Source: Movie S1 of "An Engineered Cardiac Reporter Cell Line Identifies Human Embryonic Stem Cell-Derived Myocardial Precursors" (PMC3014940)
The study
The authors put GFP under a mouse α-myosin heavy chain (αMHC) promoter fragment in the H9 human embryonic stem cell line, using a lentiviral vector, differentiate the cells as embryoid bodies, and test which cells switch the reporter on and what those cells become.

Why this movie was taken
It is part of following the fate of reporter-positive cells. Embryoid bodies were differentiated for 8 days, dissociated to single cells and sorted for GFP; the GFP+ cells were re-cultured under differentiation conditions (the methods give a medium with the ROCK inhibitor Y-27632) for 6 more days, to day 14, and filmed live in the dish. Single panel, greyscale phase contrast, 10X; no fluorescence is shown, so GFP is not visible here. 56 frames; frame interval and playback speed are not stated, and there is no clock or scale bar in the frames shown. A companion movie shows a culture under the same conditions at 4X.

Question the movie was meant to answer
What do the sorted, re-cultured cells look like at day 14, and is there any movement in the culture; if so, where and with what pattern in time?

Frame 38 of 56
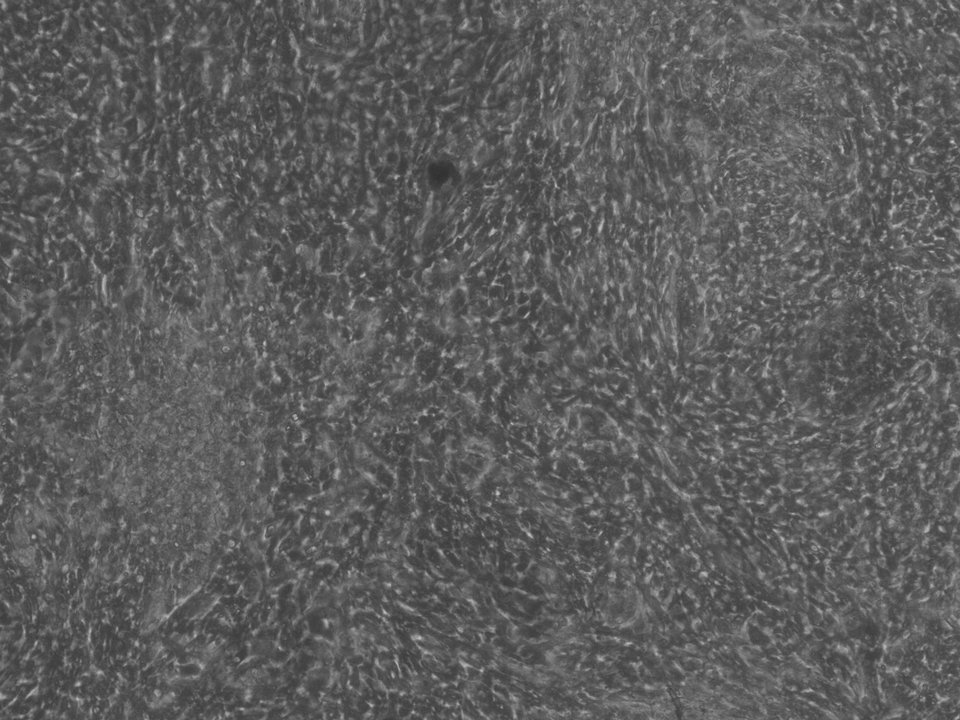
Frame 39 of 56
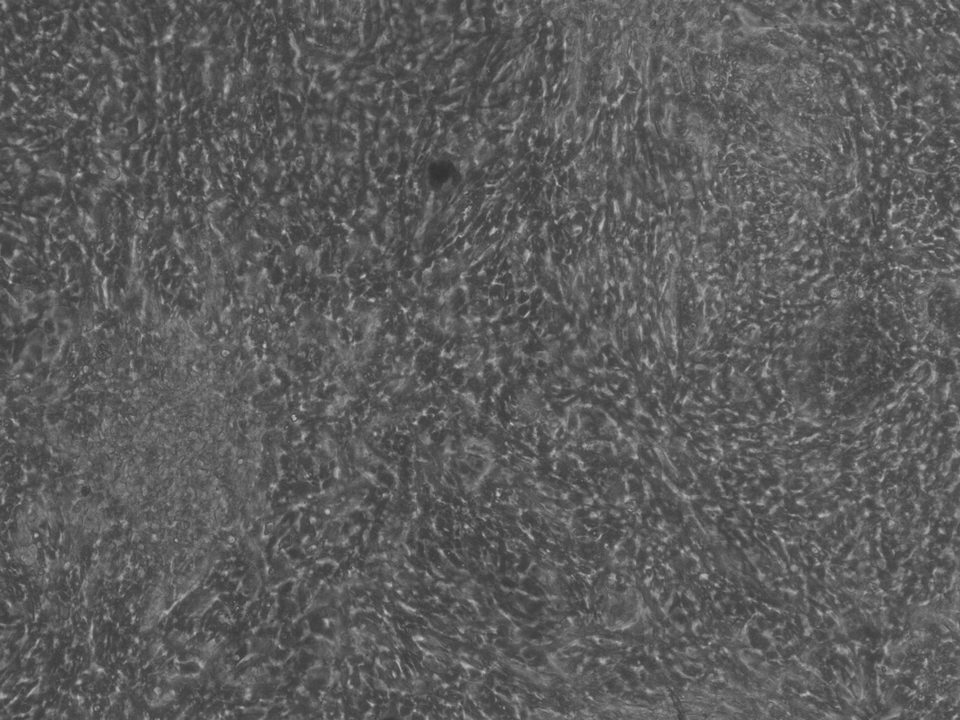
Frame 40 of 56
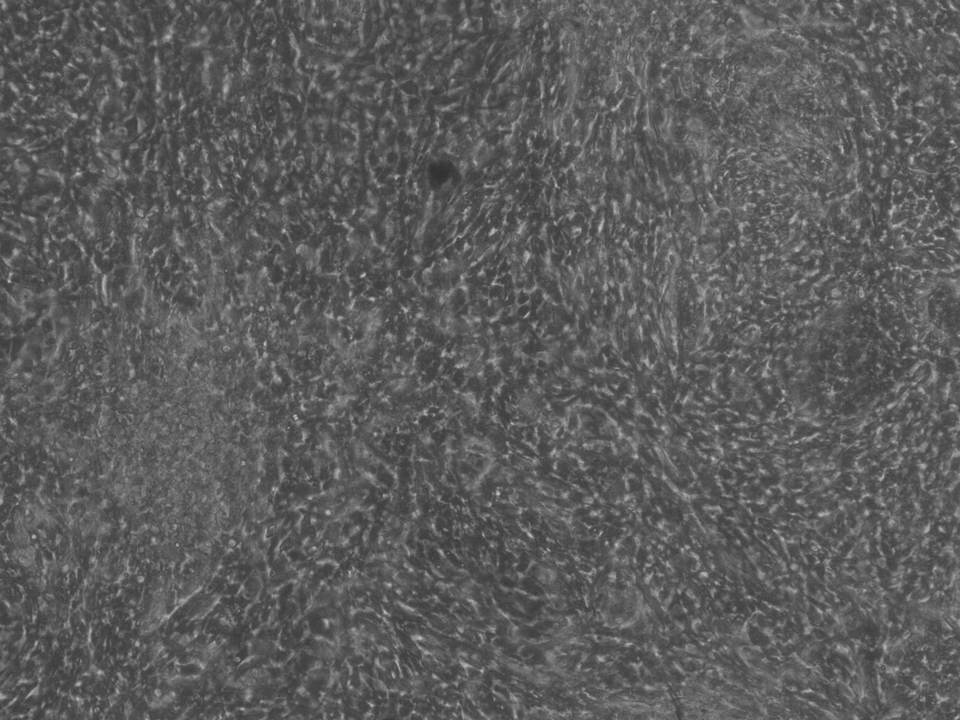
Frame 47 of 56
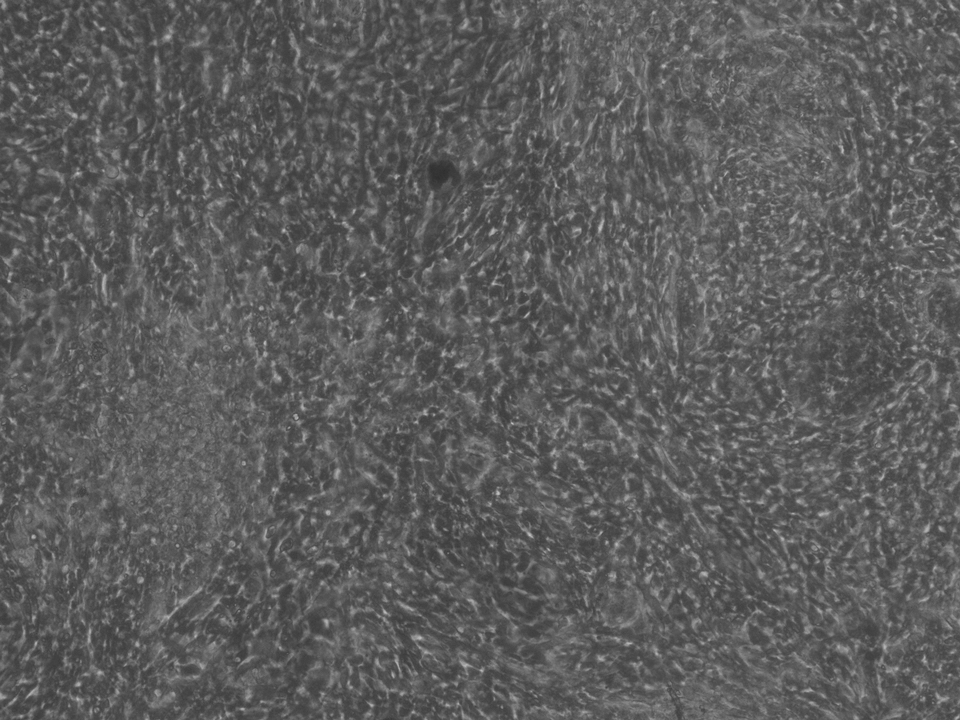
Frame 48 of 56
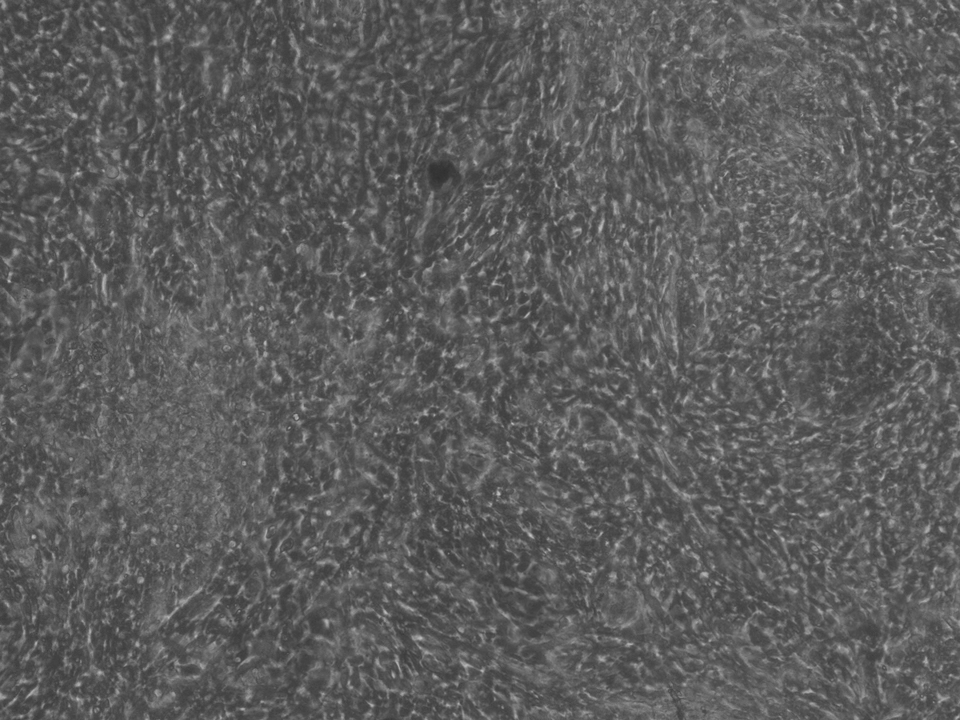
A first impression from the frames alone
The site that shortens first changes between two successive beats. In frame 38 the granular patch shows a weak inward pull from its margins while the other sites are at rest. In frame 48 the far corner has reached about a quarter of its full shortening while the patch is still at rest. A fixed difference in excitation-contraction delay or twitch speed cannot reverse the order. Inference: more than one group can start a beat, or impulses enter the view from different sides. Release order does not simply follow: the patch is later in beats 2 and 3, but level with the corner in beats 4 and 5. Each reversal rests on one frame, and the patch signal in frame 38 is small.

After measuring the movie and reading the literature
Beating patches take turns contracting first
In two films of human stem-cell-derived heart muscle, the area that starts to contract first is not always the same and can change from one beat to the next.

What cannot be tested comes first: these films show movement, not voltage, have no clock, and do not show the whole dish. Where a beat starts electrically is therefore inference.

Linked heart muscle cells normally follow whichever region fires fastest. The first reader claimed that in this day 14 sheet the region that shortens first changes between two successive beats. It does, in the one pair of beats where both onsets were caught. In frame 38 the left granular patch is at 15% of full shortening while the lower-right corner is at rest; in frame 48 the corner is at 24% and the patch is at rest. Resting scatter is about 1%, and both movements point inward to the regions' own centres. The following frames agree: the patch is the smaller in frame 39 and the larger in frame 49. Over whole beats, 3 of 5 have a leader beyond noise: the corner in beats 2 and 5, the patch in beat 4. A second timing method agrees for beats 4 and 5 but finds no lag in beat 2, so the solid count is one beat each way. Row readout, frame blending and swapped frames do not fit.

Movie S2, a wider view, also shows both orders: of 11 beats, the left group is ahead by most of a frame in two (39, 52) and the right in one (68), by image change and by displacement. Most other beats are too close to call.

The likely reading is that several regions with similar rates take turns leading a linked sheet. In S2 the left-right lag stays within 1.3 frames, which unlinked groups would do in about 1% of resamples; yet both sides speed up together late on, which weakens that test. One hidden origin with a changing route or delay is not excluded, and another group found contraction order differing from electrical order.

The paper describes 'multiple foci' and shows stills and staining, with no timing found. The biology is known: electrode arrays on stem cell-derived sheets saw the pacemaker move in 21 of 30 recordings, sometimes across consecutive beats, and rat and mouse cultures do the same. What remains is a sound label-free instance in two fields of sorted human cells. Fast voltage imaging of the whole dish over many beats would separate a moving origin from a changing route.

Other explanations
1. One fixed, perhaps hidden, origin with a changing route or delay: about 20%. For: the origin is not in view. Against: nothing shows a dropped beat or blocked territory; not excluded.
2. Unlinked groups at nearly equal rates: about 10%. Against: the S2 lag moves both ways and stays bounded (p about 0.005-0.01, with the shared-tempo caveat). In S1 there are too few beats to test it.
3. Beat-to-beat change in local excitation-contraction delay, or mechanical pull, with fixed electrical order: about 8%. PMC7511828 shows contraction order can differ from electrical order. A fixed delay cannot reverse the order.
4. Camera or codec artefact: below 3% in S1. Row readout fails because patch rows below y=450, shared with the corner, reverse too (0.137 in frame 38, -0.033 in frame 48). Blending would move all sites. Swapping frames 38 and 39 would make the corner relax and shorten again. In S2 a swap of neighbouring frames is unlikely but not excluded, since drift is too slow to test it.
5. Frame-38 noise, the first reader's own refutation test: run and rejected, about 15 SD.

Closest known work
Nearest: PMC8920264 (opened by passages). Electrode arrays on 2D stem cell-derived cardiomyocytes: the pacemaker region moved at least twice in 21 of 30 recordings, including across consecutive beats through a state with two regions. Same phenomenon, with electrical proof. Left as new here: a label-free motion example in sorted day 14 human reporter-line cells, without electrical proof.
PMC9135279 (opened): software that detects such translocations (>500 µm).
PMC9541716 (opened): murine cultures; focus changes go with longer beat intervals, read as another region taking over.
PMC4452796 (opened): calcium maps of rat monolayers, initiation sites that take turns (1.3 on glass, 2.8 on PDMS).
PMC7511828 (opened): human iPSC sheets in which contraction starts at multiple sites though excitation spreads from one; caution.
PMC9299844 (opened): uneven contraction on rigid surfaces with identical action potentials; caution.

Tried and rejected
- Fitted twitch shape: near-instant rise, times pinned to frame edges; not used for sub-frame timing. It disagrees with the weighted times in beats 2 and 3.
- First optical-flow run and first fit returned nothing.
- S2 by displacement: resting noise is large (SD 0.09-0.20), so weighted lags in the first three beats and those involving TR are unusable. Whole-frame leads at 39, 52 and 68 hold.
- S2 comparison pair: R and TR agree within 0.13 frame in 10 of 11 beats, but differ by 0.6 frame in beat 68. So order on the right side also varies once.
- S2 early beats 15 and 21 lean to the left (-0.15, -0.23 frame) though the right is larger at the peak; left uncounted.
- Drift as a frame-order check in S2: too slow.
- Brightness rise in frames 29-36: does not reach frames 38 or 48.

